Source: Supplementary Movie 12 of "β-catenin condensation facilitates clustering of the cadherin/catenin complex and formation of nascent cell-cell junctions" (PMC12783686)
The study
The authors ask whether the disordered N- and C-terminal ends of β-catenin, a core part of the cadherin adhesion complex, matter for how that complex is organised and for how cells make new junctions. They use purified proteins and cultured cells carrying normal or mutated β-catenin.

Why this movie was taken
It is one of a set comparing normal and mutant β-catenin in MDCK (dog kidney epithelial) cells. The cells' own β-catenin was knocked out and replaced with mScarlet-tagged β-catenin cIDR*, in which aromatic amino acids of the C-terminal disordered region are mutated. Cells were seeded sparsely as single cells on collagen-coated glass and filmed live by spinning-disc confocal as they met. Single panel, one channel: mScarlet-β-catenin in Fire LUT (dark blue low, through red and orange, to yellow-white high). The clock is hours:minutes:seconds since initial contact, from 00:00:00 to 02:33:00, about 3 min per frame. Scale bar 10 µm.

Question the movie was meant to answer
How is this mutant β-catenin distributed where neighbouring cells touch, and how do that distribution and the contact itself behave over time?

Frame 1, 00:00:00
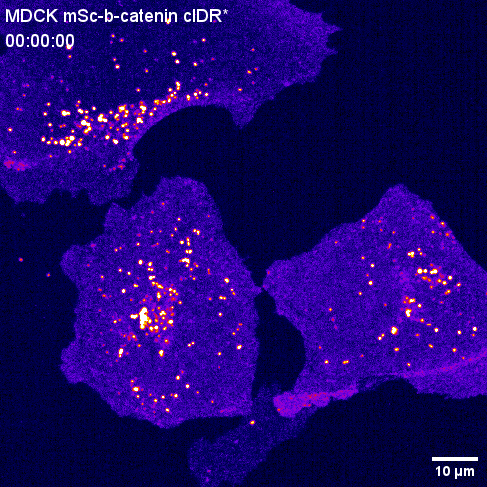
These MDCK epithelial cells are at the very start of making a junction, with adhesion not yet visibly assembled. Normally, lamellipodia of neighbouring cells meet and E-cadherin on each surface binds its partner. β-catenin holds the cadherin tail and recruits α-catenin, which links to actin, so that complexes cluster and the contact widens as actin remodels. β-catenin's folded armadillo repeats do the cadherin binding; its flexible ends are less understood. Here the only β-catenin expected is the mScarlet-tagged cIDR* mutant, so the movie tests whether losing the C-terminal aromatic residues alters how the protein gathers at contacts and how contacts grow.

At time zero, the left and right cells touch only through narrow opposing protrusions, with open gaps on either side, and mutant β-catenin is not clearly enriched at that point. It fills the cell bodies diffusely and concentrates in many bright puncta, often clustered deep inside. These could be endocytic or secretory vesicles carrying cadherin complexes, lysosomes, or protein assemblies; one channel cannot distinguish them. A brighter band lies along the right cell's lower margin, beside a thin process of another cell that holds only about half as much mutant. It is probably an earlier contact or overlapping or ruffled membrane. The upper cell lies close to the left cell, without a clear junction.

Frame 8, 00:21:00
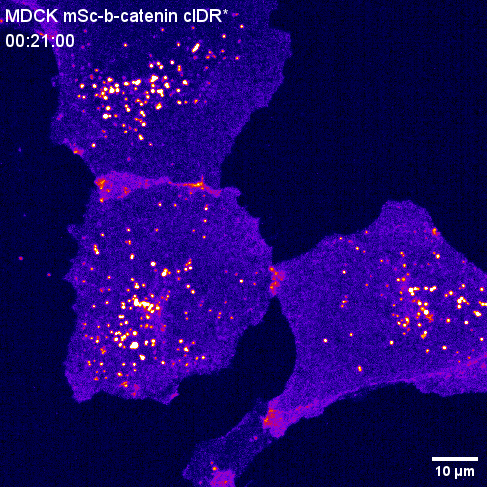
The mutant β-catenin gathers within minutes where cells meet, and the cells build a new junction quickly. A lobe of the upper cell meets the left cell by 3 min, and a fresh lamella fills the upper cell's concave edge by about 9 min. Faint, irregular patches first mark their overlap, then become a continuous band by about 12-15 min, and the contact now spans roughly 25 µm. Cadherin-catenin complexes are probably being trapped by binding across the two membranes while actin reshapes the edges. Enrichment is uneven: one end is a broad patch, probably overlapping lamellae, while the other has narrowed to a brighter line. Such bright ends could reflect active assembly or tension.

The left and right cells' contact takes another course. A patch appears there by 3 min, but the contact thins to a bare tip at 6-9 min and nearly parts. It re-forms from 12 min and is now only about 6 µm wide, yet at least as enriched as the larger contact, at roughly three times the cytoplasmic level. So with the same mutant, contact growth and protein accumulation need not match. Cytoplasmic puncta remain brighter than either junction. The right cell's lower band concentrates where it meets the dim process, favouring a contact there, and another cell's edge starts to appear over the far part of that process.

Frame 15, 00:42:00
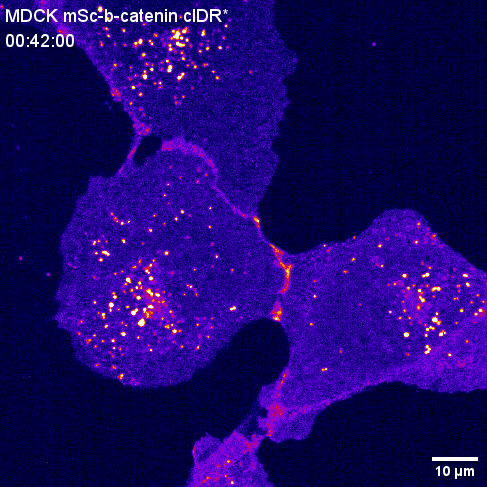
The junctions are being remodelled rather than simply strengthening, with mutant β-catenin shifting toward contact ends and the left-right contact. Along the upper-left contact, the left cell pushes smooth lobes across its neighbour from about 24 min. Their even signal is close to the sum of the two cytoplasms, as expected of two overlapping cell layers rather than dense cadherin clusters, so part of the earlier "continuous band" was probably overlap too. By 42 min most of this overlap has narrowed to a thin, dim line, while a bright cluster stays at its outer end as that end slides along the left cell toward the right cell.

The opposite end fails locally: the upper cell's margin draws inward, the broad patch shrinks to a strand, and a gap opens by 39 min and enlarges. Actomyosin pulling probably outmatches adhesion there, though the strand holds. The left-right contact lengthens to roughly 15 µm and brightens, despite a dim break within it.

A separate lower cell crawls along the dim process toward the right cell, and where they overlap the two signals again roughly add. The right cell spreads over the process from its other end, so its bright contact line there dissolves into broad overlap by 36-42 min. The mutant therefore supports expansion, but retention is patchy.

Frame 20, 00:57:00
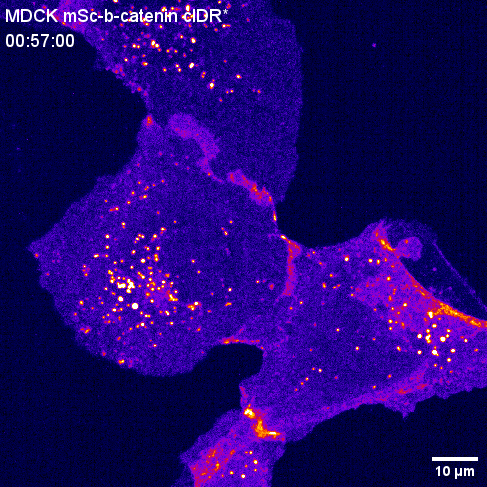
The contacts are rupturing and resealing, and the mutant β-catenin follows by concentrating, spreading out and concentrating again. The gap at the far end of the upper-left contact was only temporary: the left cell pushes a lamella into it and closes it by 51 min. Broad lobes then reappear along the thin contact, so overlap is recurrent and narrowing at 42 min was not stable maturation.

The left-right contact keeps extending as the right cell advances along its neighbour's lower side, but its lower patch separates from the upper segment and leaves little enrichment between them. Its ends remain marked, so adhesion probably grows faster than complexes accumulate or persist along its middle.

Meanwhile the lower cell, having crossed the dim process, reaches the right cell by about 51 min. Their patchy overlap condenses by 54-57 min into a compact, very bright junction about 10 µm long, nearly five times the cytoplasmic level, so this mutant can still cluster strongly and fast. The right cell's far margin draws inward into a bright arc. A dim lamella with its own concave free edge lies beyond it, so a neighbour poor in mutant protein is probably pulling on, or overlapping, the right cell there.

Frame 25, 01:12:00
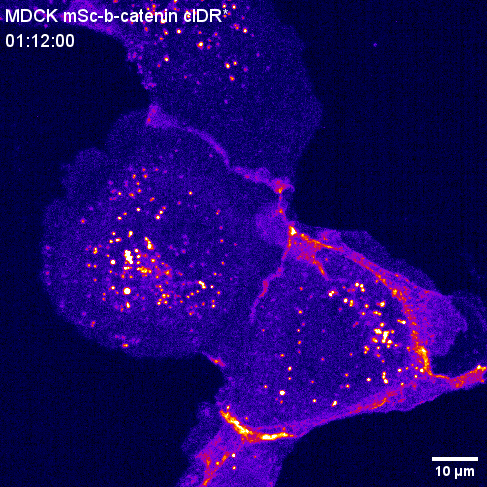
The right cell is now the most active, and its junctions are diverging. Its contact with the lower cell roughly doubles, to about 17 µm, and stays intensely enriched as it grows. The mutant can therefore sustain a dense, expanding junction, probably because complexes accumulate as fast as the contact lengthens.

The left-right contact instead narrows from a patch to a thin, beaded line about 20 µm long that fades toward its lower end. β-catenin also concentrates where this line meets the right cell's upper margin, a likely point of tension. The upper-left lobes collapse to a dim line, and a small gap beside the outer strand opens around 63-66 min, then reseals by 69 min.

From 63 min, a lobe spreads across the dim lamella beyond the right cell's bright arc, leaving the arc as an internal band. Its signal is close to the right cell's plus the dim cell's, so it is probably a right-cell lamella overlapping its neighbour. A simple free-edge fold is now unlikely for the arc, and a contact beneath or between overlapping membranes fits better. A dim skirt beyond the right cell's upper margin from about 69 min suggests that the neighbour reaches along that side too.

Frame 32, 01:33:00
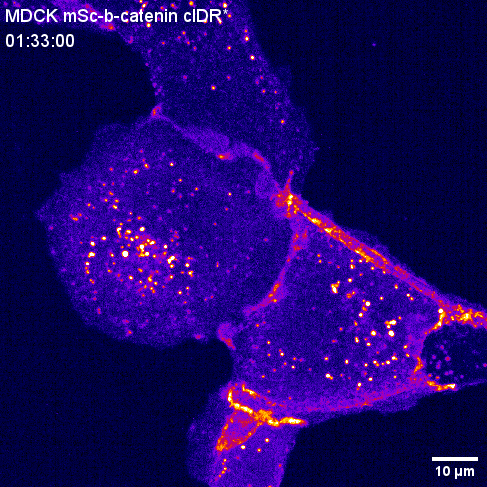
The right cell is consolidating a junction with a neighbour on its far side, and mutant β-catenin condenses as overlap resolves. The lobe keeps advancing to about 78 min, then the overlap fills with clusters by 84-87 min and narrows by 90-93 min to a thin, bright line around a dim cell holding its own puncta. This supports the contact interpretation of the arc; the dim neighbour probably has less mutant protein. The right cell's upper margin becomes a straighter, clustered band, suggesting contact or overlap under actomyosin tension.

Adhesion holds less securely on the left cell's side. A hole opens at the lower end of the left-right contact by 78 min, leaving a strand that snaps by 87 min; by 90 min a lobe renews overlap at the contact's new lower end. The upper, left and right cells converge on a bright vertex, while overlap returns along the upper-left contact. The lower cell's junction splits into bright lines bounding a wedge. The wedge lies where a strip of overlap within the lower cell, whose signal is close to the sum of the layers on either side, reaches the right cell, so three membranes may meet there. Strong enrichment therefore does not mean a settled junction.

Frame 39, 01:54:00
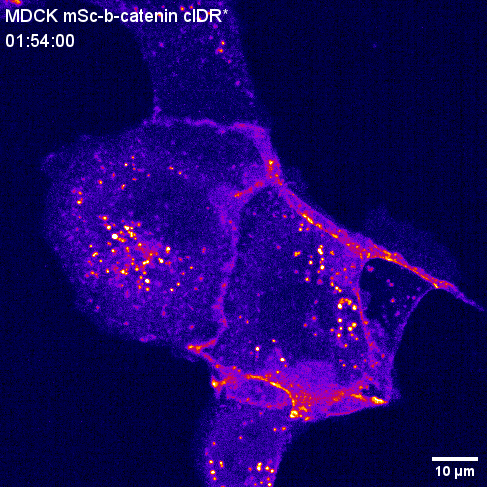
The cells are drawing into a tighter group as junctions lengthen, but the mutant β-catenin does not build up steadily along them. The dim neighbour shortens toward the right cell until its concave free edge comes into view by 01:45-01:48, a separate cell held at its corners, probably under actomyosin tension. Their shared contact straightens from a notch by 01:42. It then thins, but its apparent dimming at 01:54 is partly a brief focus loss that dims puncta too. The upper band continues along this dim cell while a faint lamella spreads beyond it from about 01:39, so the band probably includes overlap or contact with the neighbour, not just the right cell's margin.

The left-right contact reseals at its lower end and now runs about 40 µm. From 01:51 its upper part broadens into weak overlap and its median enrichment falls to about twice the cytoplasmic level, so the contact lengthens without a matching gain of protein. The upper cell's side withdraws while its overlap with the left cell condenses into a thin junction. The lower cell's bright wedge closes into a loop, then flattens into broad overlap with bright edges, so strong signal still marks active rearrangement there. In the right cell, puncta cluster toward the dim neighbour, perhaps reflecting organelle repositioning.

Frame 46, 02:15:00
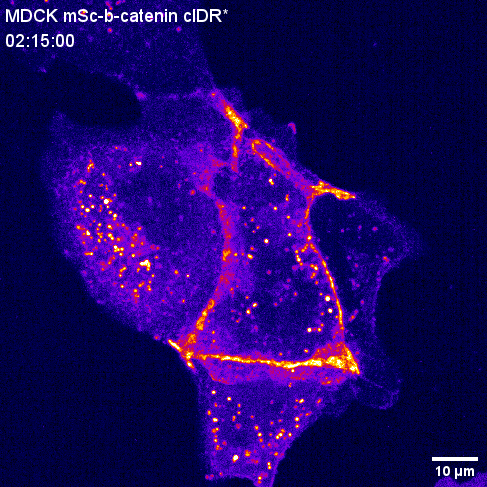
The right cell's junctions are consolidating, and the mutant β-catenin now builds up along them. The loop and overlap with the lower cell resolve: bright segments join into one line by about 02:06-02:09, which then straightens to some 35 µm and reaches about five times the cytoplasmic level. Overlapping membranes probably slid apart as actomyosin drew the junction taut, concentrating cadherin complexes, though diffuse flanks show some overlap remains. The dim neighbour's contact also brightens and straightens by 02:12.

The left-right contact condenses first, into a nearly straight line at 01:57-02:00. Lobes from about 02:03 then broaden its upper part again, while its lower part gains strong enrichment. Enrichment is thus reversible within minutes and varies along one junction, even as its overall level rises.

The upper band shortens toward the right cell as the dim neighbour's lamella spreads past it, and part of it opens into a loop, supporting overlap. The upper cell's contact with the left cell shrinks to a short, dim line, while β-catenin condenses at the vertex beside it. Puncta in the right cell disperse, so their clustering was transient.

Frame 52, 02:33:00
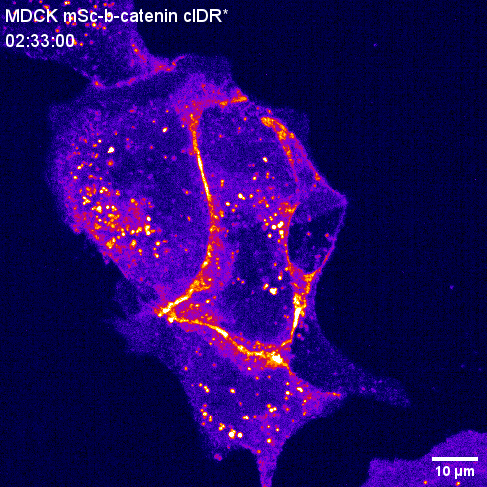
The cells end the movie still exchanging contacts, with mutant β-catenin condensing into lines and spreading out again. The upper cell peels off the right cell by about 02:24, carrying a bright remnant away on its edge, but stays joined to the left cell along a dim, curved line. Left and right cells now share a contact of about 50 µm. Its upper part sharpens from patchy overlap into a thin, bright line from 02:27, probably as actomyosin tension draws the overlapping membranes together, while its lower part broadens. Enrichment along it now reaches about four times the cytoplasmic level, so after long fluctuation this contact gains length and protein together.

The right cell pushes lobes across the dim neighbour from about 02:24, reaching its free edge by 02:33 and leaving a dark patch between them; the contact below recondenses into a bright line. The lower cell's junction splits into parallel strands around 02:21-02:27, then largely rejoins, so its consolidation at 02:15 was temporary.

This mutant therefore supports enrichment and contact growth, but unevenly, with repeated reversals. Bright cytoplasmic puncta persist, and these cells alone cannot show whether the instability comes from the mutation.

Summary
Cadherins on touching cells bind each other. β-catenin links their tails through α-catenin to actin, so a junction reflects the balance of adhesion, protrusion and actomyosin pulling. At 00:00:00 the left and right cells touch at narrow tips without clear enrichment of the cIDR* mutant, while bright puncta already fill the cytoplasm. The mutant marks both early contacts by 00:03, but the left-right one nearly parts at 00:06-00:09 before recovering. The upper-left contact spans about 25 µm by 00:21; the left-right contact reaches about 15 µm by 00:42.

Lamellae repeatedly push over neighbours and condense back into lines, and local gaps open and reseal. A lower cell crawls over a dim cell to meet the right cell at about 00:51; their junction is very bright by 00:57 and about 17 µm long at 01:12. The left-right contact loses its lower end at 01:18-01:27, reseals, and is about 40 µm long but only moderately marked at 01:54. Junctions brighten by 02:15. By 02:33 the upper cell has left the right cell, and the left-right contact spans about 50 µm, sharp in its upper part. The right cell also overlaps its dim neighbour.

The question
The mutant enriches at contacts, but patchily and reversibly. It concentrates in lines, vertices and contact ends; broad overlaps often show little more than the sum of two cell layers. Contacts differ within the same movie: the lower junction holds about five times the cytoplasmic level when condensed, the left-right contact moves between about two and four times, and the upper-left contact stays near two. Length and enrichment are not locked together.

In a companion movie of normal β-catenin, one new junction reaches about 3.6 times the cytoplasmic level by 24 min and stays at roughly 3-4 times for the next 105 min as it lengthens, with no break seen in the frames checked. Normal cells also overlap and make bright lines and puncta, so those features are not mutant-specific. The comparison fits less steady clustering in the left-right and upper-left mutant contacts, but the lower junction clusters strongly. The movie answers the descriptive question for these few cells; attributing the instability to the mutation needs many contacts.

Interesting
First, the dim neighbour appears to contain little mutant protein, about a third of the right cell's level, yet its border with the right cell is bright at 02:33. The right cell might supply most of that signal, with the neighbour's cadherin still acting as a partner. Confidence is moderate, because overlap adds signal. Mixing differently tagged cells and measuring each side would test it.

Second, cytoplasmic puncta persist throughout and cluster deep inside cells. Cells with normal β-catenin carry them too, which argues against assemblies caused only by the mutation. They could be vesicles carrying cadherin complexes, lysosomes or other assemblies; their identity is unknown. Co-imaging E-cadherin with endosomal and lysosomal markers, plus photobleaching, would separate these.

Third, overlaps repeatedly condense into bright, straight lines, as between 01:54 and 02:33. Actomyosin tension may gather complexes while membranes slide apart. Confidence is moderate for the sequence and low for the cause. Myosin imaging, laser cutting and acute myosin inhibition, with z-stacks to resolve overlap, would test it.

